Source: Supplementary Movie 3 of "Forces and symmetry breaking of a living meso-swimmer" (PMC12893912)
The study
The authors catch single living Artemia sp. with gentle suction on the tip of a thin, hollow, L-shaped glass micropipette. The pipette acts as a spring: its deflection, filmed with a high-speed camera, gives the swimming force. Animals are caught by the head or the tail (abdomen) and ideally aligned with the bent tip. Most measurements are on larvae about 0.4 to 1.5 mm long, which swim with their secondary antennae.

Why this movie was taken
It shows a trial of the same tethering method on an adult Artemia, larger than the larvae and with additional swimming appendages along the trunk (thoracopods). The animal is in brine (artificial sea water). Single panel, greyscale optical microscopy, no fluorescent marker; body parts are not labelled. The L-shaped object entering from below is the micropipette. The printed clock runs from 0.00 to 1.07 s; about half of the file's frames are repeats. Scale bar 500 µm. Frame rate and catch site are not stated for this movie.

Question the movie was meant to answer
How does an adult Artemia move when held by the pipette, and how does the tether behave meanwhile?

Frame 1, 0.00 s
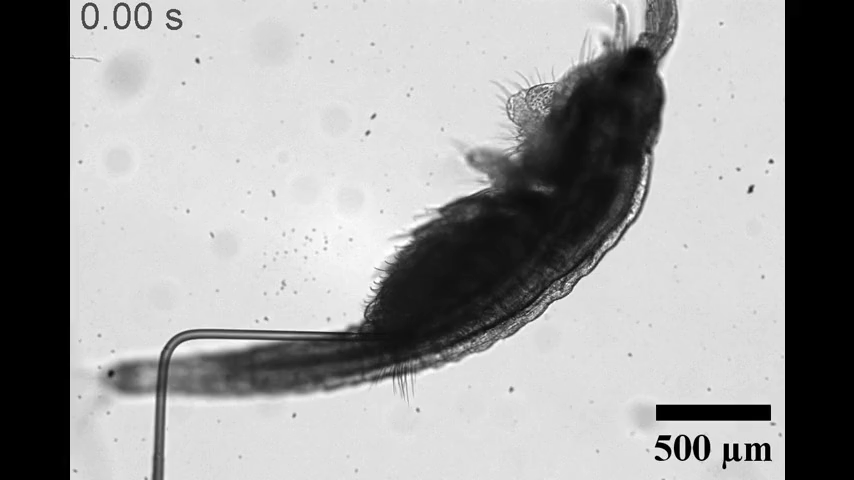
The animal is a branchiopod crustacean built as a row of paddles on a flexible trunk. The head, with its dark eye and an antenna leading out of view, lies at one end, and a slender, limbless abdomen at the other. Between them, the leaf-like, setae-fringed thoracopods pack the ventral side into a mass too thick for light to pass. The translucent dorsal margin is probably cuticle over haemolymph space, where a tubular heart normally runs.

In adult Artemia, about eleven thoracopod pairs beat in a metachronal wave, each limb slightly out of phase with its neighbour. They spread on the backward power stroke and fold on recovery, driving swimming, feeding and gas exchange. In larvae the second antennae do this work. The trial asks whether a spring pipette can hold an animal driven by this larger limb set and register its force. This one spans roughly 3 mm, small for an adult.

The pipette tip meets the rear of the trunk near the abdomen's base, apparently the catch site, though overlap hides the contact. The trunk is bowed dorsally outward. Most posterior limbs lie packed together, while a gap separates them from protruding anterior limbs, consistent with limbs at different stroke phases. One frame cannot establish beating, or give a zero-force position for the pipette.

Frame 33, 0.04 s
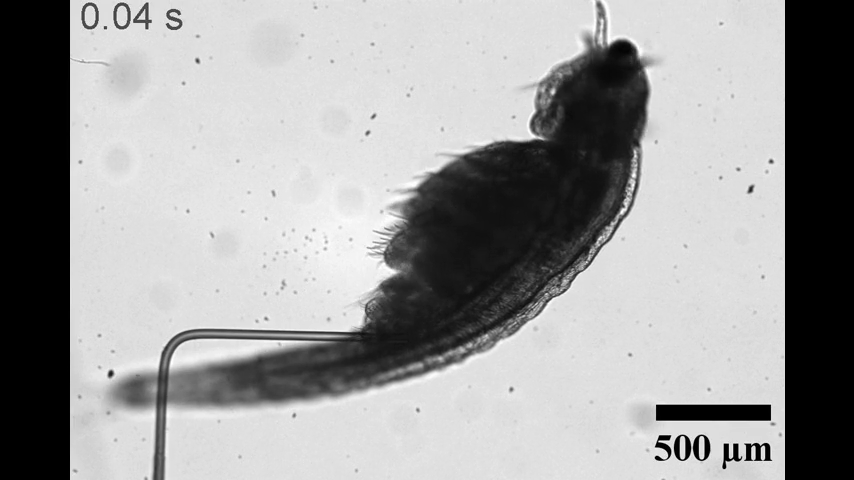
The thoracopods are finishing a backward sweep that passes from limb to limb toward the head, which supports the metachronal beating inferred earlier. The protruding anterior limbs swing back and join the packed row one after another, the rearmost of them first. The gap therefore travels forward until it lies just behind the head appendages. Each limb is probably in its power stroke, pushing brine toward the tail. At the rear, the setae beyond the trunk withdraw and a new notch divides the hind limbs, possibly the start of their recovery.

A setose second antenna also swings dorsally beside the head and then disappears from view, while the slender first antenna stays extended. Such a setose swimming antenna is a larval feature, so with the small size this may be a late juvenile.

The head shifts ventrally as the abdomen tip moves dorsally, roughly 70 µm, as if the body pivots about the catch site. The pipette is drawn headward by about 6 µm within the first 15 ms, then eases back. This small shift comes during the power stroke, so limb thrust probably reaches the tether, with part of it lost to turning the body.

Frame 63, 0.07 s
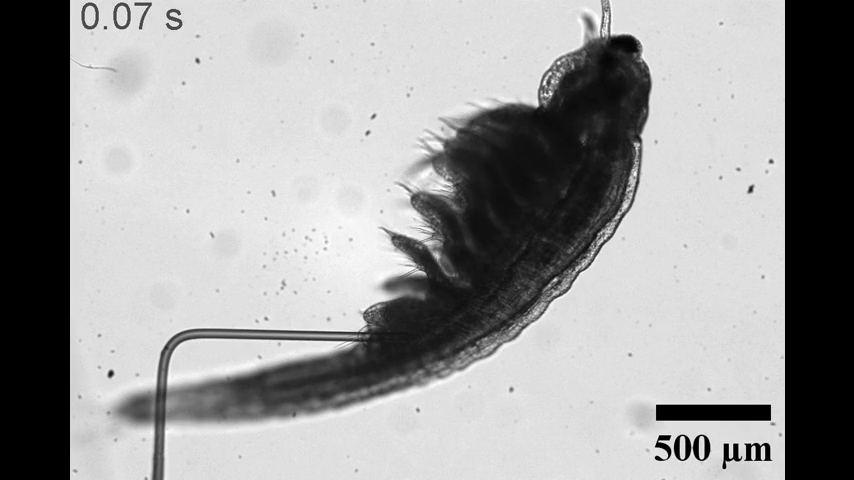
The thoracopods have now turned to recovery, and this too passes from tail to head, so the notch among the hind limbs was indeed its start. The limbs peel forward off the packed row one after another, roughly one every 5 to 7 ms. Each blurs as it swings, with its setae trailing tailward, and then shows as a slim, separate blade. Trailing setae and a narrow profile are what a folded limb would show, probably cutting drag on the return. The front of the row also advances, closing the gap behind the head, while the hindmost limbs by the pipette stay nearly still. The widening spaces probably draw in brine, as in feeding branchiopods.

The abdomen swings roughly 60 to 75 µm further dorsally, but the head now moves forward rather than ventrally. That suggests the trunk flexes around the catch site, more than the rigid pivot I proposed. The pipette drifts tailward by about 3 to 4 µm and stays there while the limbs recover. This fits a loss of thrust, or backward drag from the returning limbs.

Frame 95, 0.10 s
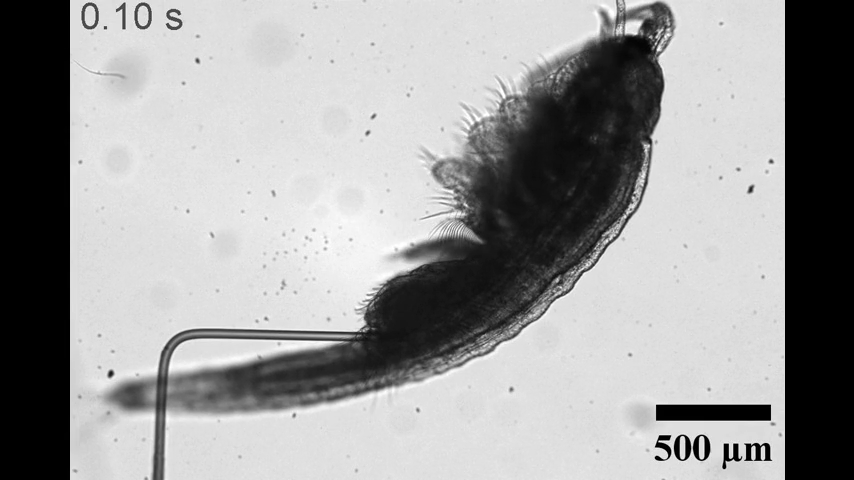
A new power stroke is sweeping through the thoracopods from the rear, while recovery reaches the front. The slim hind blades swing tailward one after another, roughly one every 10 ms, and fold onto the rear pack, which now covers the pipette tip. Setae reappear beyond the dorsal edge there. Closing these spaces probably expels brine backward. The anterior limbs instead swing headward with setae splayed, and the front ones now overlap the probable labrum. A closely spaced setal comb, possibly the filter, is exposed at the boundary. This boundary still lies near mid-trunk, well behind its place at 0.00 s, so the first cycle is not yet complete and lasts longer than 0.1 s.

An appendage arches in front of the head, probably the second antenna returning.

The head now moves dorsally and the abdomen ventrally, roughly 60 µm each, reversing the earlier rocking. Limb torque changing sign about the catch site could explain this, though trunk muscles may contribute. The pipette flicks headward and back by about 4 µm as the first hind limbs sweep, a hint that single limb strokes reach the tether.

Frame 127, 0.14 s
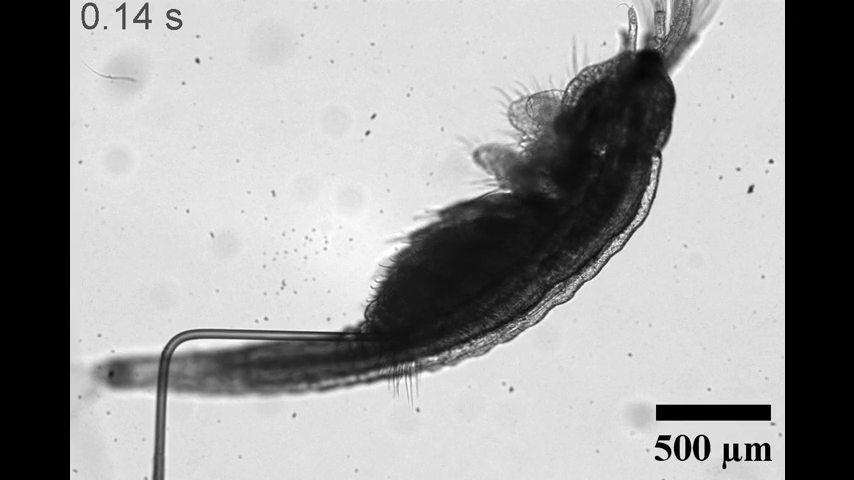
The power stroke carries on through the thoracopods from the trunk's middle toward the head. Limb after limb, roughly one every 10 ms, turns from a broad, setae-splayed paddle into a slim blade and folds onto the rear pack, so the gap again reaches the last few protruding anterior limbs. This restores the arrangement seen at the start and gives a first full cycle of about 0.14 s, near 7 Hz. The hind limbs have not yet opened a notch, and their setae project clearly beyond the dorsal edge. A slim outline also appears in this stroke, perhaps a flat limb seen edge-on, so it alone does not prove folding on recovery.

A second antenna swings from the ventral side past the front of the head, then spreads its setae dorsally, probably still beating.

The head moves dorsally and the abdomen ventrally, about 100 µm each, continuing the turn that began with this power stroke. The opposite turn came with recovery, which supports limb torque about the catch site, though trunk flexion may contribute. The pipette moves headward by about 4 to 5 µm and then partly returns, as expected if the stroke pulls the animal forward.

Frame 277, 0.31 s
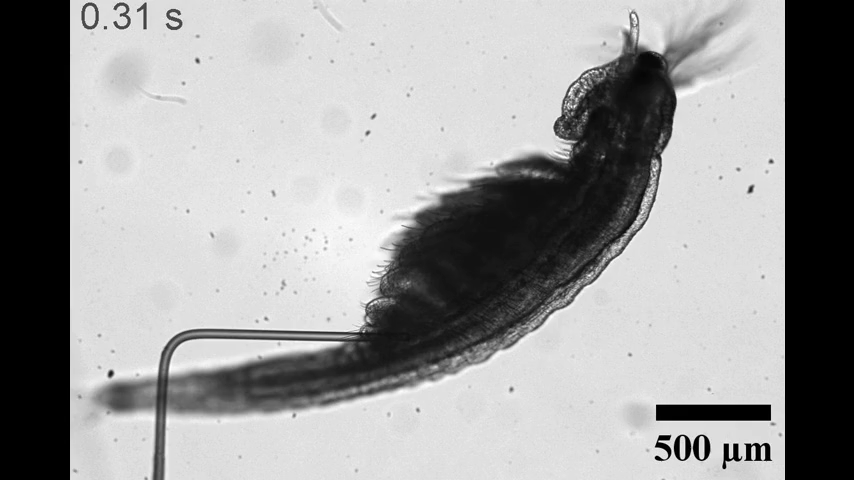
The thoracopods complete slightly more than one full metachronal cycle, and the rhythm holds steady. From the packed state a notch opens at the rear, recovery travels headward, and a new power stroke follows from the tail until the two or three most anterior limbs again protrude. The starting arrangement returns after about 0.14 s, near 7 Hz, matching the first cycle. By 0.31 s the hind limbs are starting recovery again.

The second antenna keeps the same period: it disappears, arches past the front of the head, then fans its setae dorsally. Probably linked segmental motor circuits set both rhythms.

The rocking is also locked to this cycle. The abdomen tip swings dorsally about 200 µm while recovery spreads, then returns ventrally during the power stroke, with the head moving oppositely. Limb torque about the catch site remains the simplest cause, with trunk muscles possibly helping.

The pipette follows the same cycle. It rests about 4 µm tailward during recovery, then shifts headward in a series of small kicks during the power stroke, spanning about 9 µm in all. The tether therefore does register the limb beat, though only weakly, and the animal stays held.

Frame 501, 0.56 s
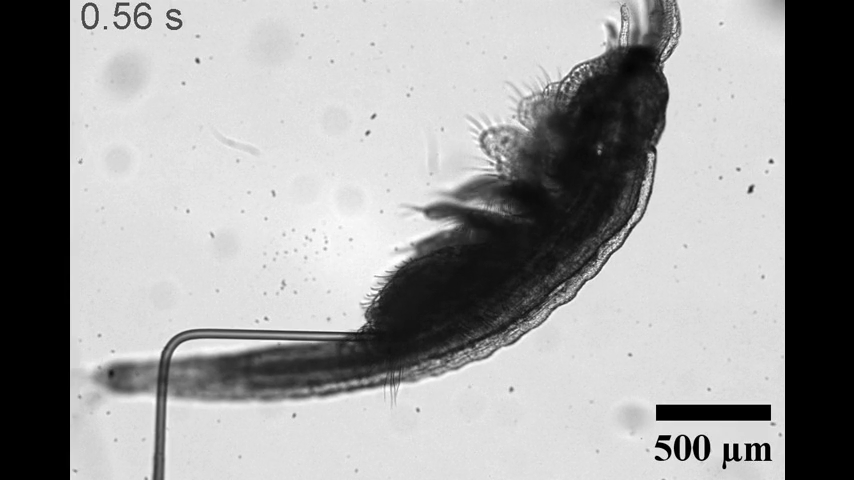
The limb rhythm holds steady. Just under two metachronal cycles pass, and the 0.31 s arrangement returns at 0.45 s, again giving about 0.14 s, near 7 Hz. Recovery spreads from the hind limbs to the front in roughly 0.07 s. A power stroke then follows, and by 0.56 s it has reached mid-trunk, with the splayed front limbs not yet swept back. At its boundary a setal comb is exposed between successive limbs, moving headward. This suggests many limbs carry one, as filter-feeding branchiopods do.

The second antenna seems to extend this sequence. It fans backward as the front thoracopods close, and returns past the head soon after they swing forward. Larval and trunk propulsion therefore run together, supporting a late juvenile or a young adult retaining a larval stroke.

The abdomen again swings dorsally during recovery and returns during the power stroke, by about 200 µm. The pipette repeats its small cycle, tailward in recovery and headward in kicks during the power stroke, over roughly 10 µm. The hold is secure, but much of the limbs' effort seems to rock the body, which bends and turns far more than the tether moves.

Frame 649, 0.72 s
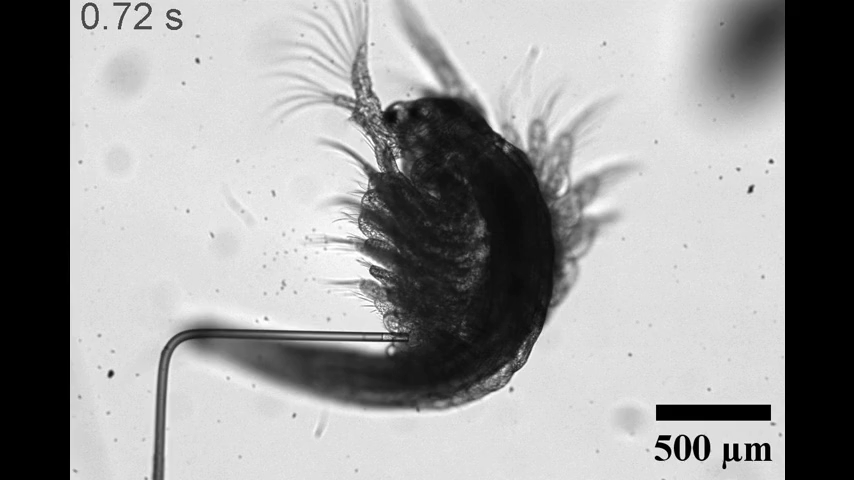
The animal breaks from steady swimming into a strong bend and twist, probably a struggle or turning manoeuvre powered by trunk muscles. The last cycle already departs from the pattern: most thoracopods finish the power stroke, but the foremost visible limb stays forward against the probable labrum, and recovery leaves the hind limbs at about 0.60 s. The trunk then curls ventrally, carrying the head about 1 mm while the abdomen follows from the other end. It also rolls, so both compound eyes, both second antennae and limb rows on both sides of the trunk come into view.

The thoracopods then pause. At the earlier pace, a new power stroke should have begun in the hind limbs near 0.65 s and packed them by 0.72 s, yet all stay splayed. The second antennae do not pause with them: they swing forward and fan at about 0.70 s, where their earlier rhythm would put them. A command that stops the trunk limbs probably spares the antennae.

The exposed pipette tip lies over the hindmost limbs, supporting a catch site there. It moves by no more than about 6 µm in all, no more than in swimming, so the flexible body probably bends and rolls around the contact.

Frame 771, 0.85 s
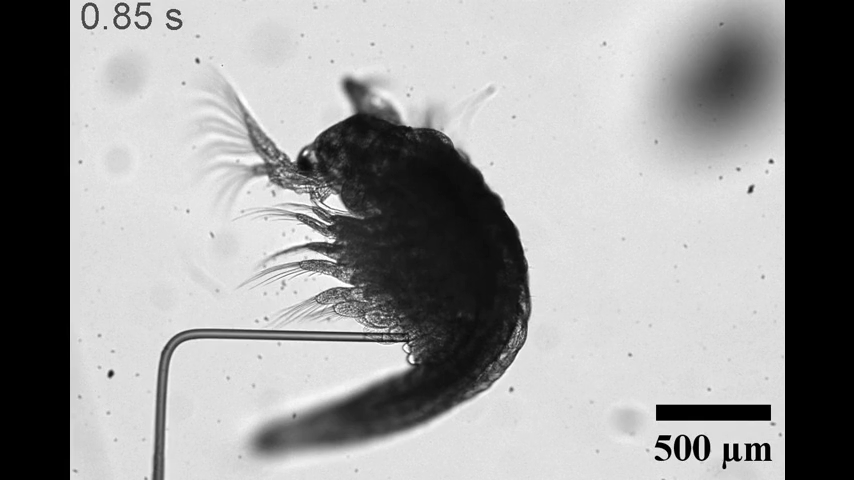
The animal is coming out of its twist. The trunk rolls back, so the far limb row and far eye disappear behind it. The bend loosens only slightly: head and abdomen turn the same way, about 30° around the catch site, the head ventrally and the abdomen tip dorsally by roughly 0.5 mm. Trunk muscles probably drive the roll, with antennal thrust possibly helping the turn.

The two second antennae sweep backward together by about 0.76 s, linger, then swing forward again by 0.85 s, at most about 20 ms behind their swimming rhythm. The thoracopods meanwhile stay splayed, with no packing wave, and so miss the next expected power stroke as well. Only near 0.84 s do the hindmost limbs close up and slant tailward over the pipette tip, perhaps starting one. The antennal rhythm can therefore run without the thoracopod wave.

The pipette shows the same split. It flickers by about 3 to 4 µm as the antennae sweep, then stays within roughly 1 µm from 0.76 to 0.84 s while the trunk limbs are held still. Its larger shifts during swimming therefore probably came mostly from the thoracopods. It holds the animal while letting the body turn about the contact.

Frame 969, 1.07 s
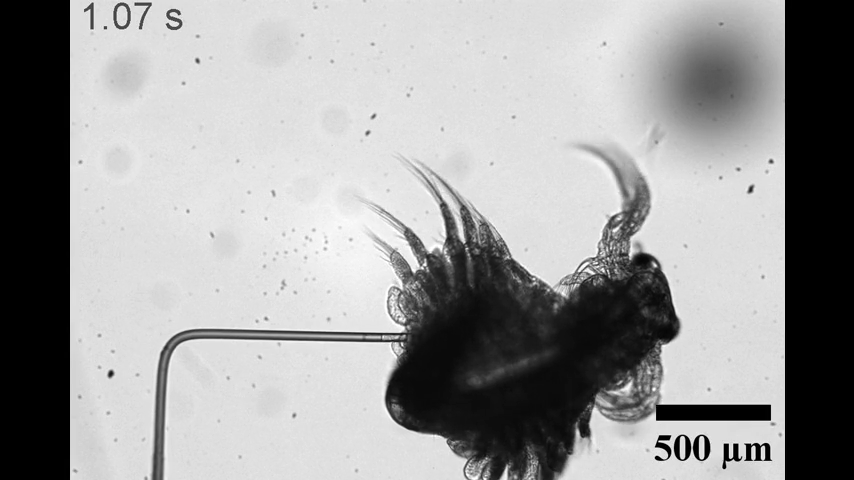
The animal reverses its ventral curl and arches dorsally, then twists again. By 0.93 s the trunk has straightened and its dorsal side turns concave, wrinkling the thin dorsal cuticle into segment-sized folds. The head continues dorsally until about 1.00 s, probably driven by dorsal trunk muscles, with limb thrust adding torque about the catch site.

The thoracopods make a power stroke again, confirming the start suspected at 0.85 s. It packs the rear first and reaches the foremost limbs by about 0.97 s. The hind limbs stay packed until about 1.02 s, longer than in steady swimming, then recovery spreads headward. The second antennae sweep back by about 0.91 s, before the front limbs close, whereas in swimming they follow them. They stay folded until about 0.98 s and are only swinging forward at the end, so the swimming phase order has not returned.

From 1.00 s the trunk rolls, showing both limb rows and both compound eyes, with a smaller median spot, probably the naupliar eye. The abdomen points along the line of sight.

The pipette now makes its largest shifts: about 12 µm ventrally between 0.86 and 0.95 s as the body swings dorsally, then a 10 µm kick headward at 0.99 s. It holds, but these forces mix trunk bending with limb thrust.

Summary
The animal swims with a row of thoracopods that beat as a metachronal wave: each limb sweeps tailward, pressing on the brine, then swings forward, and the phase passes from tail to head. From 0.00 to about 0.58 s this rhythm is steady, with a cycle of about 0.14 s (near 7 Hz). The setose second antennae beat at the same period, sweeping as the front limbs close. The head and abdomen rock oppositely about the catch site once per cycle, by about 200 µm at the abdomen, probably through limb torque with some trunk flexion. The pipette shifts in the same rhythm, tailward in recovery and headward in the power stroke.

At about 0.6 s trunk muscles probably take over. The body curls ventrally and rolls, the head moves about 1 mm, and the thoracopods stay splayed, missing two expected power strokes. The second antennae keep beating close to their earlier rhythm. The thoracopods begin a power stroke near 0.85 s as the trunk rolls back. The trunk then straightens, arches dorsally until about 1.00 s, and rolls again, ending with the abdomen along the line of sight at 1.07 s.

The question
The movie largely answers how the animal moves: steady metachronal swimming with rocking, then a ventral curl and roll (from 0.6 s), and a dorsal arch with another roll (0.93 to 1.07 s). The tether holds throughout, apparently at the rear of the trunk near the abdomen's base; the tip exposed at 0.72 and 1.07 s supports this.

The pipette does respond, but weakly. In swimming it shifts by about 6 to 10 µm per cycle at 7 Hz, and it is nearly still (within about 1 µm) from 0.76 to 0.84 s while the thoracopods pause. Its mean position in swimming and in that pause differs by less than 0.5 µm, so no sustained net pull is evident along this axis. Its largest shifts, about 12 µm and then 10 µm the other way, come with the dorsal arch. In the authors' larval movie the pipette swings roughly 50 µm per beat, though its stiffness may differ. Force remains unanswered, since stiffness and a zero-force position are not given. The file's own description calls this force experiment unsuccessful. The oblique, rocking and finally rolling body, which mixes thrust with torque and trunk bending, is a probable reason.

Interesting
1. The second antennae still beat with large setae, phase-locked to the thoracopods in swimming. The animal may be a late juvenile, or a young adult sharing propulsion between larval and trunk limbs. The locking is fairly certain, the stage uncertain. Staging animals and tracking both limb sets through development would test this.

2. The two rhythms separate during the bend: the antennae go on beating within about 20 ms of schedule while the thoracopods miss two power strokes. When the thoracopods restart, the antennae sweep before the front limbs close instead of after. Their motor circuits may be separable, with a command that stops only the trunk limbs. Confidence is moderate, from one event partly hidden by roll. Filming many bends from two angles, or recording motor nerves, would test it.

3. Steady swimming gives way abruptly to a ventral curl, then a dorsal arch. This could be an escape or righting response to being held. The sequence is clear, its cause unknown. Comparing its frequency in free and tethered animals, and after controlled touch or suction changes, would help.

